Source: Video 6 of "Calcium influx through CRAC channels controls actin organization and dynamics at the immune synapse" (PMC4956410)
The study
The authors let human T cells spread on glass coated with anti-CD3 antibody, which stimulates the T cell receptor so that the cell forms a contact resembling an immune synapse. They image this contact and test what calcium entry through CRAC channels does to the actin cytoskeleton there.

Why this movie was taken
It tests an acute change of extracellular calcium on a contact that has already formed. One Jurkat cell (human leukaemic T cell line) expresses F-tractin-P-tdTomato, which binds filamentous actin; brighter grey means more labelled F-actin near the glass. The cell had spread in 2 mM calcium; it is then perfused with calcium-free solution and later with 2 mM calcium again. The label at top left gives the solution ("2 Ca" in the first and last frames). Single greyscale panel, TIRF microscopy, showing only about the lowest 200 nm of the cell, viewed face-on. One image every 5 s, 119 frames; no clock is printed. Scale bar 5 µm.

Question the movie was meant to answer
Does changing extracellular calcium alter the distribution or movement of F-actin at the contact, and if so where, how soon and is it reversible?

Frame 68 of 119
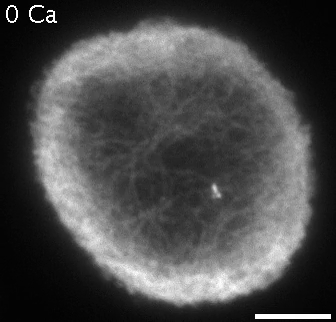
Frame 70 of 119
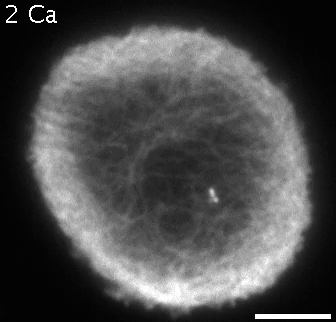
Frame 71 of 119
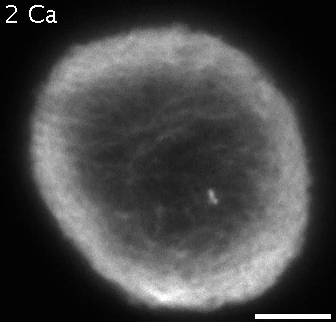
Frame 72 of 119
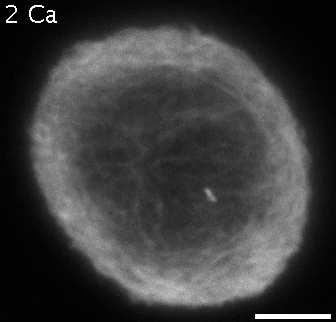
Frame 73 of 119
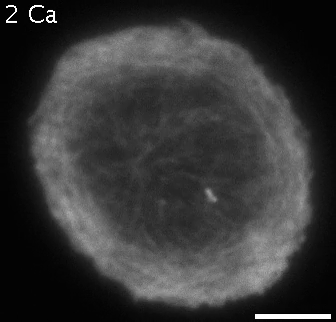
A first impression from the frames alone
The large clearing after calcium return occupies the footprint already marked out by the band in calcium-free solution. Seen: the clearing at frames 75-76 has nearly the same outline as the sparse interior net inside the sharp band at frames 65-70, and is much larger than the small off-centre clearing at frames 1-27. Calcium return removes the net and thins the band without first moving their common border much. Inference: the larger, emptier centre may not need calcium overshoot. The calcium-free period may have redistributed actin into a symmetric band around a sparse interior, so re-entry only had to remove a weak net. That would be history dependence: the same solution gives a different architecture depending on what preceded it.

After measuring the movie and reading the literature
Returning calcium empties an already enlarged actin hollow
In 2 of 2 T cells filmed throughout, removing calcium widened the dim, actin-poor centre of the contact, and in 3 of 3 filmed cells returning calcium dimmed the actin before its inner border moved; that the larger centre is a lasting effect of this history is untested.

What is not shown comes first. No movie has an untreated cell over the same time, a varied calcium-free interval, or calcium readout with the actin border. Lasting history dependence is therefore untested.

A T cell spread on activating glass builds an F-actin rim around an actin-poor centre. The first reader saw that the large centre after calcium return lies where the calcium-free cell already had a sparse interior. That holds. The core was 55-66 um2 before removal, 129 at the end of 0 Ca and 115-132 after return. The border moved a median -0.20 um at frames 75-77 and +0.11 at 92-97, against up to 0.16 in steady solution, while outer signal fell to 0.55 and deep interior to 0.39. Two corrections: the rim dims but does not stay thinner, and a shrunken cell outline fits the frame-76 clearing at least as well as the 0-Ca interior does. Area and position are inherited; a remembered outline is not shown. Blur makes frames 71-73 unreliable.

Across filmed cells, the border stays put at first in 3 of 3. The hollow enlarges in 0 Ca in 2 of 2 with a before period. Later fate differs: held for minutes in the main movie, moved in about 0.8 um in Video 12, about 1.45 um in Video 9.

The best reading is that calcium thins actin across the contact, leaving the layout, and renewed inward flow then resets it by a varying amount. This mechanism is inferred. Extrapolated maturation falls well short of the doubling, but gives 96 of 122 um2 at frame 115, and about half or more of the lasting excess in Video 12. Higher calcium after return may explain the extra emptiness. Filaments live seconds, so a border kept for minutes needs upkeep.

The paper displays the larger hollow in Figs 3A, 5A, 6A, 7E and 7G without measuring it. Fig 5A even shows, by eye, a larger hollow kept after return, at 5 mM. Against generality, Figs 3C, 5 supp 1B and 6 supp 2A show no clear enlargement, and the text reports F-actin entering the centre in 15 of 45 cells and full reversal within seconds. F-actin density showed no memory. The nearest other opened paper, PMC5140269, describes a transient calcium-driven actin loss without this layout. What is left as new is small: a measured, initially inherited border in three cells.

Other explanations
(a) Maturation with time. For: the clearing was appearing over frames 1-25; Video 12's radius was rising before removal. Test run: a straight line through the pre-removal main core predicts 79 um2 at frame 69 (seen 129) and 96 at frame 115 (seen 122). In Video 12 it predicts 4.23 um at frame 16 (seen 5.94) but 4.53 at frame 27 (seen 5.00), so it accounts for about half or more of the lasting excess. As cause of the 0-Ca doubling about 10%; as main cause of the final size about 40%.
(b) Higher cell calcium after return. For: the final deep interior is 0.43 of its first-period value but the outer rim 0.92; Fig 5C links higher calcium to less F-actin; Video 12 and Fig 5A return to more calcium than they began with. Against as cause of size: the area was reached before return. About 50% for the extra emptiness, 10% for the initial size; its role in keeping the size is untested.
(c) Focus, TIRF depth or display. Blur affects frames 71-73; sharpness recovers by 74-76. About 5%.
(d) Trivial rim geometry. The outline test supports this for shape: outline fits as well or better at frames 76 and 81 of the main movie. In Videos 12 and 9 the 0-Ca border fits better just after return (0.93 v 0.81; 0.96 v 0.92), but the outline fits better later. About 60% for shape in the main movie; it does not explain the equal area.

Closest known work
PMC4956410 (source, opened): nearest. Same cells and images; reports narrower lamellipod in primary cells, denser F-actin and slower flow in 0 Ca, and reversal. Left as new: the measured enlargement of the hollow in 2 of 2 filmed Jurkat cells and the border being inherited at first in 3 of 3.
PMC5140269 (calcium-mediated actin reset, opened): fast loss of cortical actin on calcium entry, reverting within minutes; differs in being transient, linked to actin at the ER through INF2, and silent on synapse layout in the passages read.
PMC4448150 (opened): cytotoxic T cells clear synaptic actin, which later recovers; no calcium switch in the passages read.
PMC2593776 and PMC5560663 (abstract openings only, not opened): calcium and receptor mobility; contractile arcs.

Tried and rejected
Steepest-gradient border jumps to filaments and the bright speck. Otsu area is ragged in the first 2 Ca period and leaks in Video 9; the band-relative core probably leaks there too, so half-maximum radius is preferred for Video 9, a choice made after seeing the outlines. Angular shape correlation 0.15-0.74, inconsistent. Remembered outline: rejected for the main movie by the scaled-outline test. Maturation as cause of the doubling: disfavoured by linear extrapolation only. One script failed. Video 9 distances in a check are about 3% low; corrected in a check. Seven searches of the open literature; non-open papers not covered.

